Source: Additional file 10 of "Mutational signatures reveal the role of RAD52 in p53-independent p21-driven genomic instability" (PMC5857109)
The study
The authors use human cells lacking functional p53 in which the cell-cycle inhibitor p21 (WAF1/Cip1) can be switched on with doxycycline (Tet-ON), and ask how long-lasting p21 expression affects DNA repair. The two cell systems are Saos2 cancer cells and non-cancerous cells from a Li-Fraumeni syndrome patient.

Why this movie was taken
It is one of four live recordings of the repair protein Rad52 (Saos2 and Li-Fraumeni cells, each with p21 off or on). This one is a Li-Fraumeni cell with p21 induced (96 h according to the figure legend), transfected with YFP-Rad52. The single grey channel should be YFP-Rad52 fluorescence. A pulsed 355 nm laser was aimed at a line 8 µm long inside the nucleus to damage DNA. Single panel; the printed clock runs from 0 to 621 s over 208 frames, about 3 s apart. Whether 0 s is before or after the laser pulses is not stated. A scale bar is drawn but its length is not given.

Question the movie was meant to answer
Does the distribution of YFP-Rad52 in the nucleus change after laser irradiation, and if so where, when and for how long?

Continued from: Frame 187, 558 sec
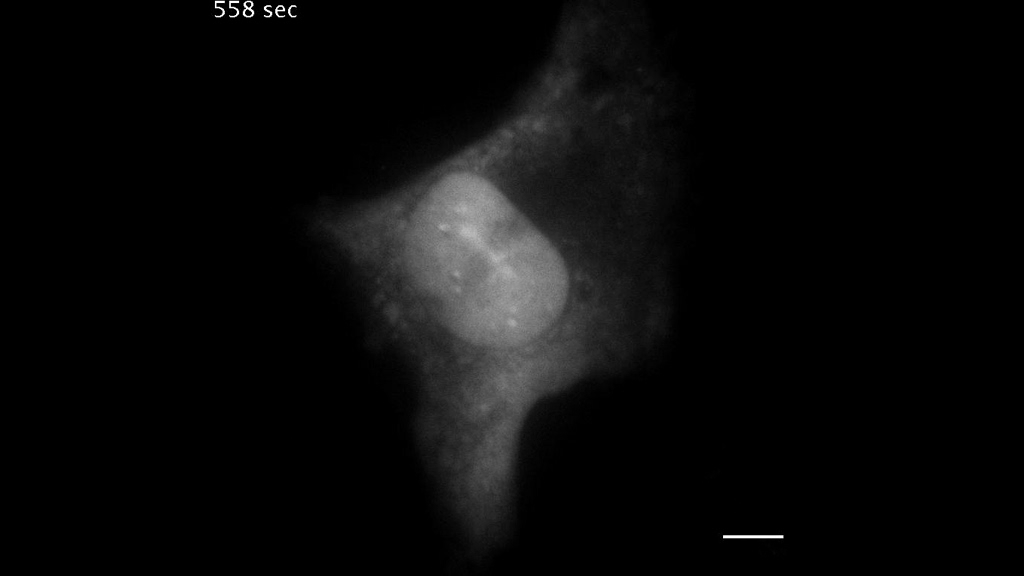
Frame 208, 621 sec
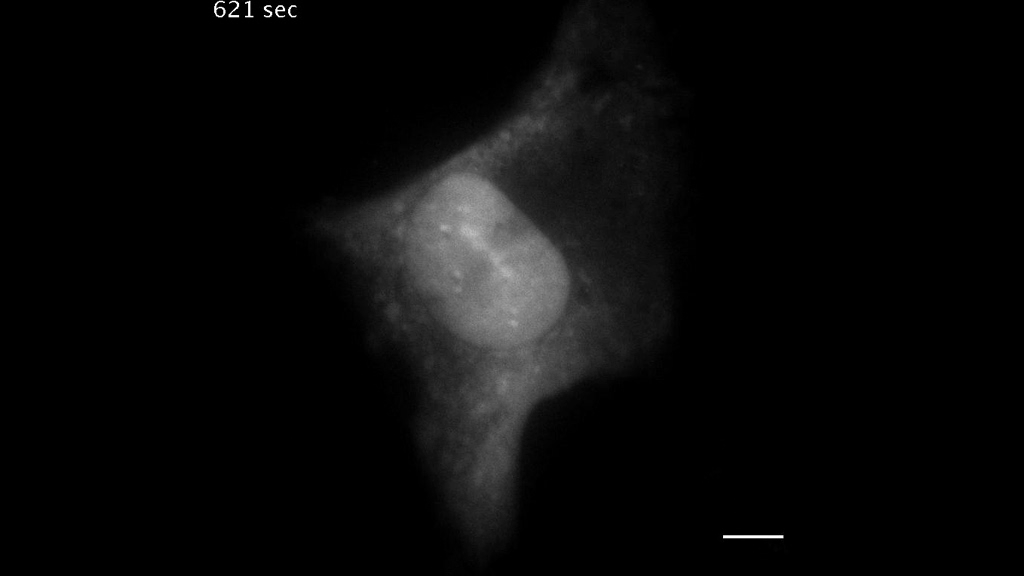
Rad52 has settled into a nearly balanced state on the damaged chromatin: over this last minute the track shows no loss, and about ten minutes after the strike a weak, patchy line still stands about a quarter above its surroundings. The patches keep their places. This supports a small fraction held, or continually rebinding, at lasting lesions, perhaps where single-stranded DNA persists.

The older spots keep their contrast and there is no second wave of recruitment. The free pool drifts down by about 2% and the cytoplasm by about 7%; because the track fades no faster than its surroundings, this is probably slow bleaching, a focus change or a thinning cell rather than a response at the damage. The rounded Rad52-poor area beside the track persists.

Overall, Rad52 in this cell loaded within seconds, was at its clipped maximum from about one to two minutes, left the track mainly between two and five minutes, and then persisted weakly and almost unchanged from about 400 s to the end. That shows binding and release, not completed repair, and p21's contribution can be judged only against the p21-off cells.

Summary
This Li-Fraumeni nucleus, without functional p53 and with p21 induced, holds a large, mobile pool of YFP-Rad52 plus a few steady spots. The laser starts to strike between 12 and 15 s and probably bleaches Rad52 along its path, continuing briefly after 15 s. By 18 s mixing with unbleached protein has turned the sharp dark band into a shallow depression, showing that much of the pool moves within seconds. From 21 s a strip of damaged chromatin, less than a third as wide as the bleached band, captures Rad52 faster than it lets it go, and the pool supplies it. The track brightens rapidly until 50–60 s, more slowly to about 90 s, and holds until about 120 s, although display saturation hides the exact peak. Release then dominates: the track thins by 168 s and stands about 40% above its surroundings at 246 s, 30% at 285 s and 22% at 402 s. After that its contrast stays level to 621 s, so some Rad52 stays bound or keeps rebinding, while nucleus and cytoplasm both dim slowly, probably from imaging or focus. What Rad52 recognises here is not shown; single-stranded DNA, RNA–DNA hybrids and PARP-dependent signals are candidates. Release may reflect loss of those sites or handover to other factors, and does not prove repair.

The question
Yes, Rad52 redistributes, and this movie shows it clearly for this cell. The uniform interior at 0 s is the baseline, and the depression at 18 s is bleaching and refilling rather than recruitment. Rad52 then accumulates along the irradiated line, visibly from 21 s (6–9 s after the strike began), and the line is brightest at about 60–120 s. It is declining at 168 s, faint by 402 s and no fainter relative to its surroundings at 621 s, so accumulation lasts at least ten minutes. The end of retention lies beyond the movie. Whether p21 changes this behaviour cannot be settled here. The companion p21-off Li-Fraumeni cell also forms a line, about 9–12 s after its strike, strongest about 20–70 s after it at roughly 30% above its surroundings, and still visible at ten minutes. So p21 is not needed for Rad52 to arrive or stay. Accumulation looks stronger with p21, but these are single cells with different expression and bleaching.

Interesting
First, Rad52 begins accumulating within 6–9 s, probably before extensive resection; after ion irradiation its foci took about ten minutes to hours to appear (PMC3408406). Early binding may therefore use PAR, RNA–DNA hybrids, which recruit Rad52 through CSB at oxidatively damaged transcribed DNA (PMC6175878), or directly exposed single strands. The timing is clear, the cause a guess. PARP inhibition, RNase H1 expression, MRE11 inhibition and a DNA-binding-deficient Rad52 could separate these.

Second, the track loads most at its two ends and remains weaker in the middle as it empties, ending as fixed patches whose contrast no longer falls. Laser dose or local chromatin may set how much Rad52 binds and how long. I am fairly sure of the pattern, less of the late patches because focus shifts. Co-imaging histone H2B and RPA, with varied dose and line position, would test this.

Third, the older spots persist while the track empties, and the one beside it eventually rivals the line. They may be long-lived repair intermediates, perhaps from replication stress, or overexpression clusters; persistence is clear, identity uncertain. Endogenously tagged Rad52, RPA and γH2AX staining, and FRAP of spots versus track would help.

